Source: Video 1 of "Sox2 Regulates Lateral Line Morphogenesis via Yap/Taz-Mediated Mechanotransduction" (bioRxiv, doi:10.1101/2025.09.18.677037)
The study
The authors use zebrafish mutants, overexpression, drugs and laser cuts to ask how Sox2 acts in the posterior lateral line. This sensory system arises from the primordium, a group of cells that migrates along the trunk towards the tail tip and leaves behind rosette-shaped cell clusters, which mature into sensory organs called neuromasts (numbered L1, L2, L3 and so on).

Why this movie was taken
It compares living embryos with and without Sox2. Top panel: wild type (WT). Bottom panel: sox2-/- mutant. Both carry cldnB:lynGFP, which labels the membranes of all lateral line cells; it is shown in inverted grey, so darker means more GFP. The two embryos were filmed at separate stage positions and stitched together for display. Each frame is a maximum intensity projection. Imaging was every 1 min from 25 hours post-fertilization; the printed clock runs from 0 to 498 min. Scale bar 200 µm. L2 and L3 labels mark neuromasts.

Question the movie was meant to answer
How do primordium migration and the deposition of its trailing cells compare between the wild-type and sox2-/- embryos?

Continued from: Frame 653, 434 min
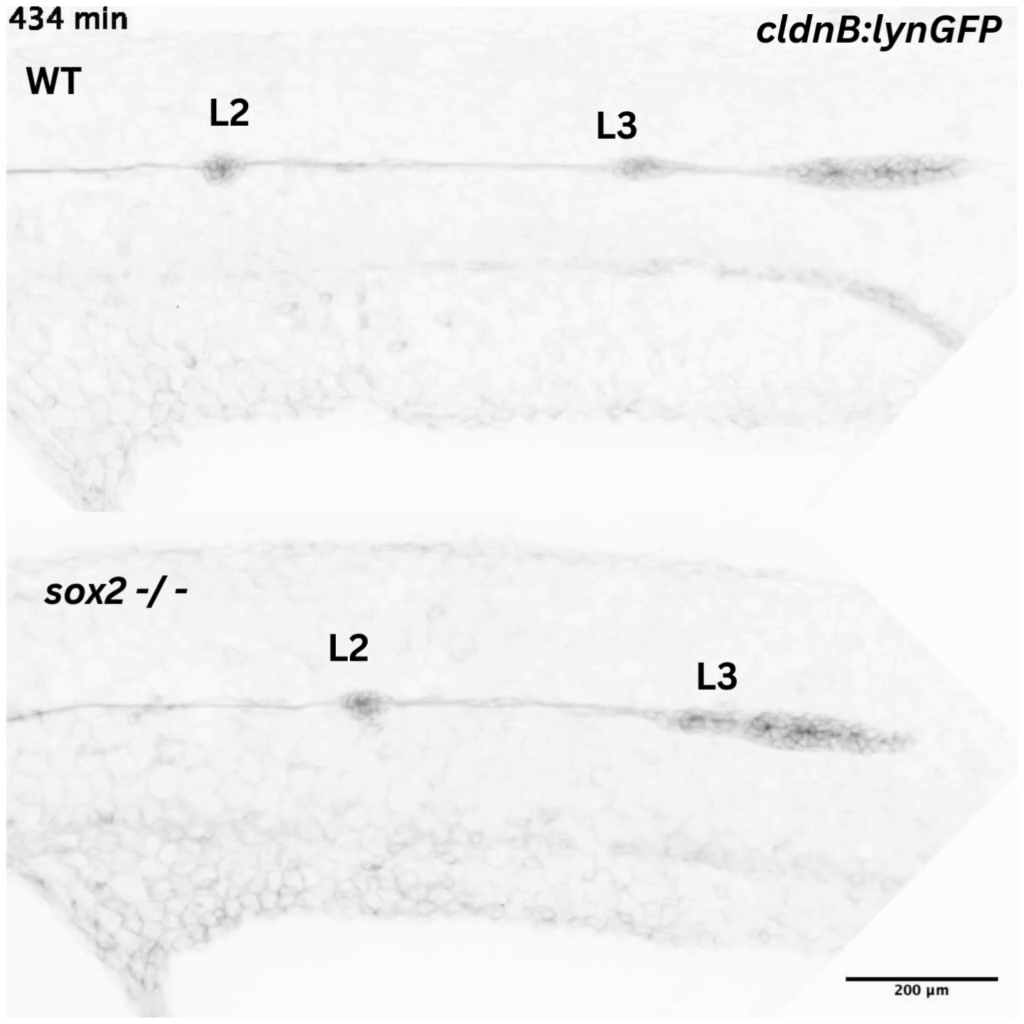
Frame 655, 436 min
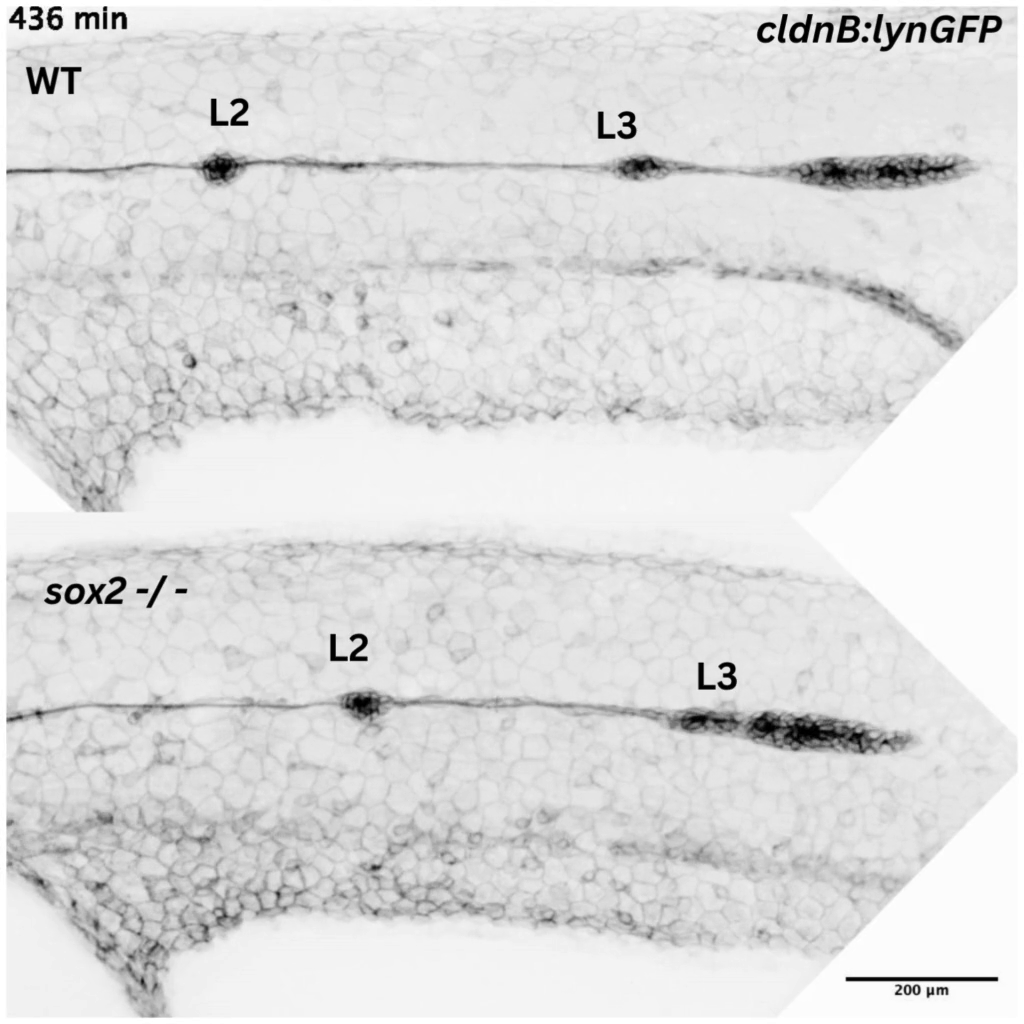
Neither lateral line takes a new step in these two minutes: primordia moving at 1.6–2 µm/min should advance only about 3–4 µm, which is barely measurable here. The returning membrane signal, shared by skin and pronephric duct, shows the cells' organization more clearly.

The sox2 mutant's L3 is an elongated group about 85–90 µm long with its own dense focus, probably a rosette centre. It abuts the next cluster across a narrow, paler zone crossed by cell membranes, so the groups are distinct but still joined. This supports a boundary forming before release, with rosette assembly largely intact. The wild type has already stretched a chain of roughly 140 µm between L3 and its primordium, whose two dense foci still show no constriction between them.

Both L2 clusters remain parked and compact, so the mutant's cells can complete deposition. Its delay at L3 still fits prolonged motility, sustained adhesion, or both.

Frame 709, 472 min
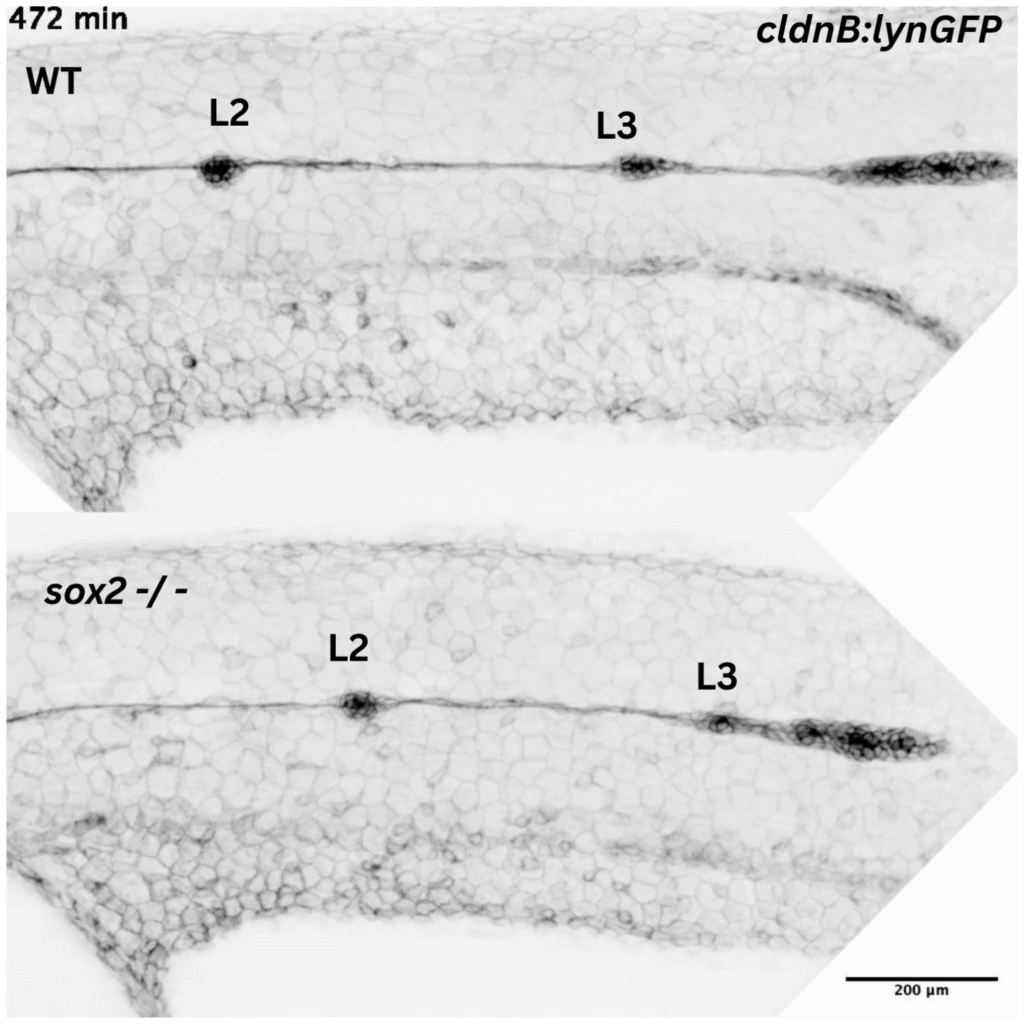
The sox2 mutant is now setting L3 free, so its second deposition, like its first, is late rather than blocked. L3's dense focus moves only about 30 µm in 36 min, near 0.9 µm/min against about 1.4 before, while the first focus of the primordium ahead advances about 60 µm, and a narrow zone opens between them. The trailing cells are probably losing motility gradually. The link is still thicker than the wild-type chain, and the compact part of L3 has shrunk to roughly 50 µm as cells thin out on both sides, probably into interneuromast cells. A cell at the front of L3, next to the bridge, rounds up at about 445–452 min and is replaced by two small cells by 455 min, most likely a division, so L3's cells are still multiplying while they separate.

Wild-type L3 stays parked while its primordium's rear edge gains about 55 µm; its tip reaches the edge of the field, so leaders can no longer be compared.

One caution: mutant L2–L3 spacing is currently about 480 µm, against 550 µm in the wild type, and in both embryos the constriction behind L3 formed roughly 240–250 min after the one behind L2. The start of the second deposition thus seems shifted rather than slower; what lags in the mutant is the narrowing of the link into a chain.

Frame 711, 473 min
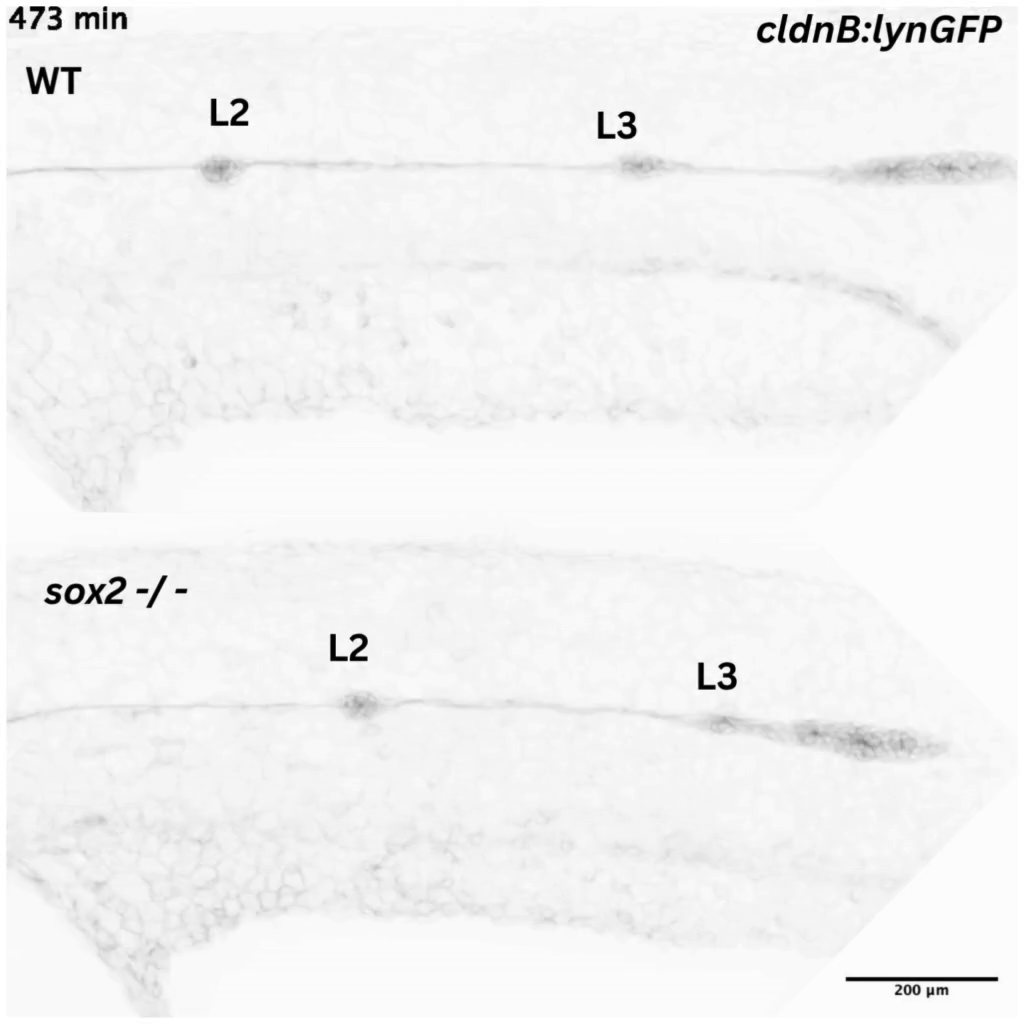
Neither lateral line moves measurably in this one-minute step, as expected for primordia advancing at about 1.6–2 µm/min, so no deposition step is completed. The lynGFP signal drops together in primordia, neuromasts, skin and pronephric duct of both embryos, so this is not GFP loss in the lateral line.

The sox2 mutant's L3 keeps its small dense focus and is still joined to the primordium by a tapering bridge of cells, which stays visible while most skin outlines fade. In the wild type, only a thin chain links the parked L3 to its primordium. The mutant bridge therefore probably still contains several cells side by side that have yet to stretch into a single chain, which supports release being under way but unfinished. Both L2 clusters remain compact and in place, so the earlier deposition is stable with or without Sox2.

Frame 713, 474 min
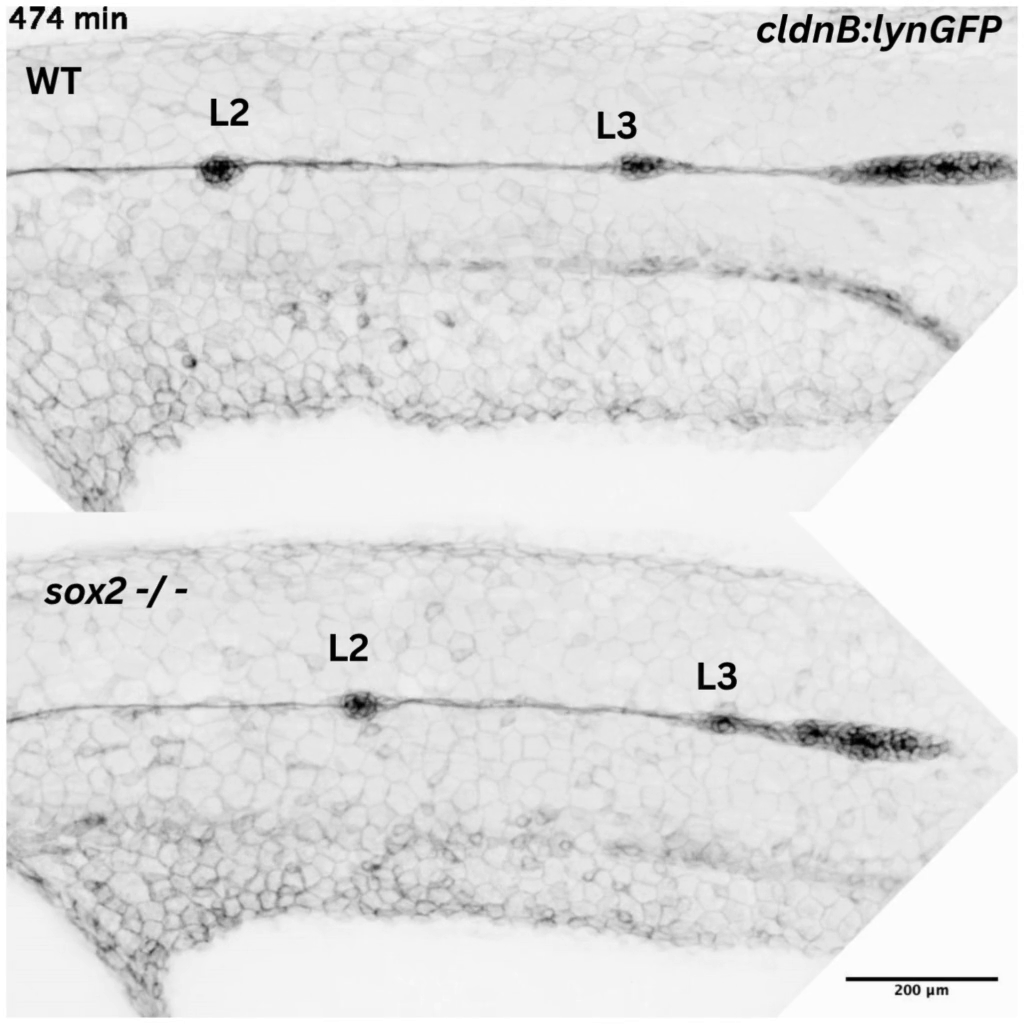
Neither lateral line advances measurably in this one-minute step, and no deposition step is completed. Membrane signal returns together in neuromasts, primordia, skin and pronephric duct, so the cells did not change their GFP.

The clearer outlines support the idea that the sox2 mutant's L3 is still being released. Several membrane strands, probably elongated cells lying side by side, join it to the primordium, whereas a thin chain follows the wild-type primordium. Mutant L3 has one small focus in a compact part roughly 45 µm long, against about 65 µm in wild-type L3. It may therefore retain fewer cells, although it is at an earlier step and a projection cannot give cell counts.

The mutant primordium ahead still holds about three dense foci, probably rosette centres, so rosette assembly continues without Sox2. The wild-type primordium has two strong foci in view and no constriction between them, so its next deposit has not begun to separate.

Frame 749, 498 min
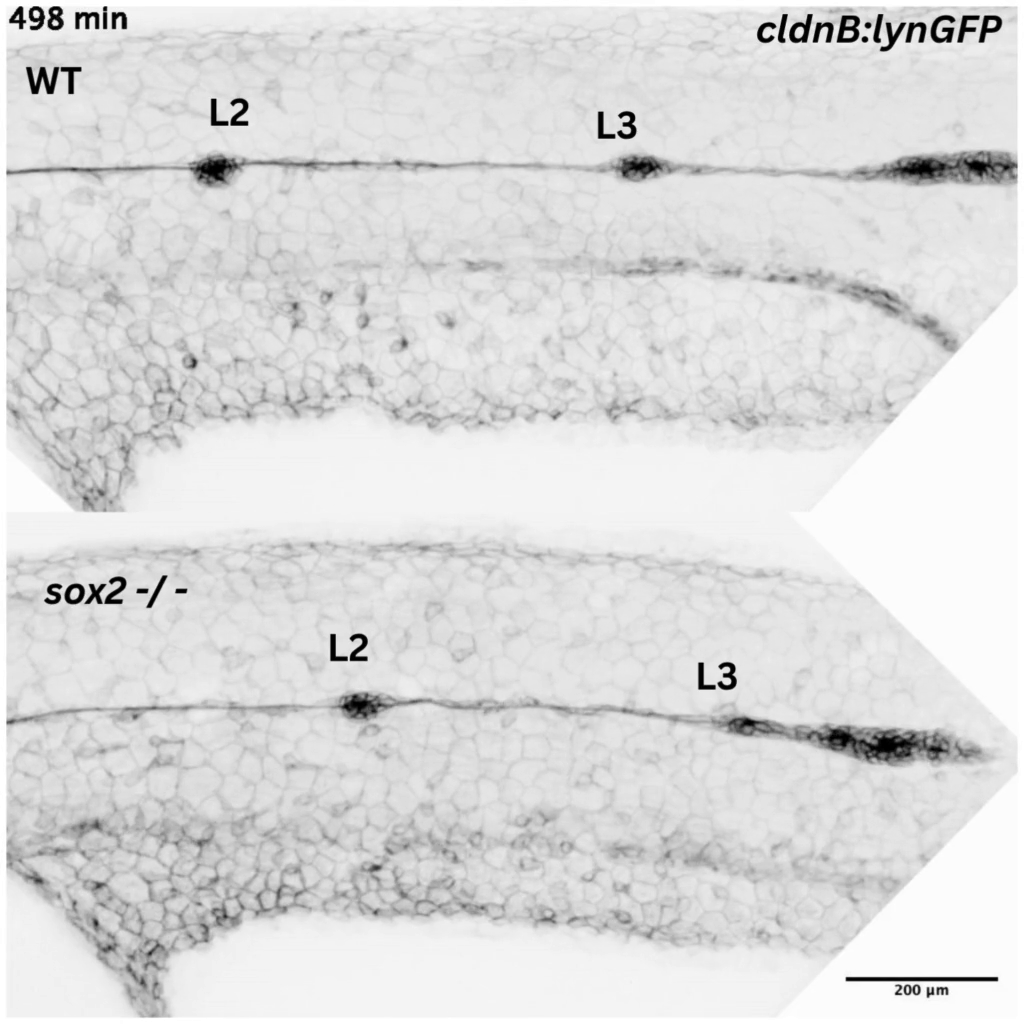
The sox2 mutant's L3 is still being carried along when the movie ends, so its release has begun but not finished. Over 24 min its focus travels about 28 µm (roughly 1.2 µm/min), no slower than before, against about 30–38 µm for the foci ahead. The gap hardly widens, the bridge stays several membranes thick, and L3 elongates. Its cells are therefore probably still motile, or towed through persistent adhesion.

Wild-type L3 instead stays parked and rounds up, as L2 did earlier, while its primordium's rear edge gains about 30 µm and draws out a thin chain.

In this pair, the mutant leaders migrate at near-normal speed and rosette-like foci form, but the trailing cells stop late and further tailward relative to the yolk extension. Mutant L2 remains close to where it stopped, so deposition can be completed without Sox2. Starting stage and embryo-to-embryo variation remain uncontrolled here.

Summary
The posterior lateral line primordium migrates tailward and sheds rosette-shaped clusters. From other work, leading cells follow a self-generated Cxcl12a gradient, and Fgf signalling behind them builds rosettes that slow and drop off.

In both embryos the leading edge averaged about 2 µm/min, with pauses while followers caught up, and dense membrane foci, probably rosette centres, persisted. In the wild type, the neck behind L2 was thin by about 70–80 min; L2 slowed gradually and was round by 225 min. L3's neck was thin by about 320–330 min and L3 was almost parked by 401 min. Separation began before motility was lost, and probable interneuromast cells stretched into a thin chain.

In the sox2 mutant, a rear group marked off at 0 min closed up with the body by 30–40 min. L2's neck opened from about 205 min and was narrow by 225 min. L2 kept drifting (about 0.8 µm/min at 225–268 min), stopped by about 330 min and compacted. L3 kept pace with the body until about 388 min, was set apart by 433 min and was still travelling on a thick bridge at 498 min. Trailing cells can therefore stop without Sox2, but here did so later and further along the trunk.

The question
Partly answered. Leader speed was similar: between 0 and 434 min both tips advanced roughly 900–940 µm. Deposition differed. Measured from the start of the yolk extension, mutant L2 ended roughly 130 µm further tailward than wild-type L2, and L3 roughly 85 µm further and still moving.

L2's release was about 150 min late by the same neck width. The mutant tip began roughly 165 µm behind, about 80–85 min of migration, so stage could explain about half of this. The shifted positions also suggest trailing cells that migrate too long. But a second wild type, in the study's Video 2, left L2 about 320 µm past the yolk extension, beyond the mutant's roughly 265 µm, and that L2 crept about 100 µm after its neck opened. This pair alone therefore cannot show that position or drift depends on Sox2. Other work reports delayed deposition, with Wnt activity spreading rearward, when Sox2 is lost together with Sox1a or Sox3, and a variable effect in sox2 mutants alone [PMC12190404].

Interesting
1. Deposition cycle: in both embryos L3's constriction began roughly 240–250 min after L2's. The wild-type neck then thinned to a chain within about half an hour, but the mutant's stayed several membranes thick from about 453 to 498 min. Sox2 may affect how trailing cells let go more than how often clusters form. Confidence is low: the Video 2 wild type took about 320 min between its two necks. Test: film many stage-matched siblings through L4, tracking rosette birth, neck opening and arrest separately.

2. Leader division and stalling: in the mutant, two cells at or near the tip rounded up and divided at about 280 and 288 min, close to when its tip stalled. Mitotic leaders may briefly lose traction. I am fairly sure of the divisions, not of the link, as the wild-type tip also paused near 275 min. Test: label nuclei and relate tip speed to each leader's mitosis.

3. Parked L2 creeps back: wild-type L2 shifted about 25 µm headward from 300 to 498 min and mutant L2 about 10 µm after 375 min, while overlying skin moved no more than about 2 µm. Chain tension or growth beneath the skin could pull them; the Video 2 wild type showed no clear shift. Test: cut the chain on either side and measure recoil.

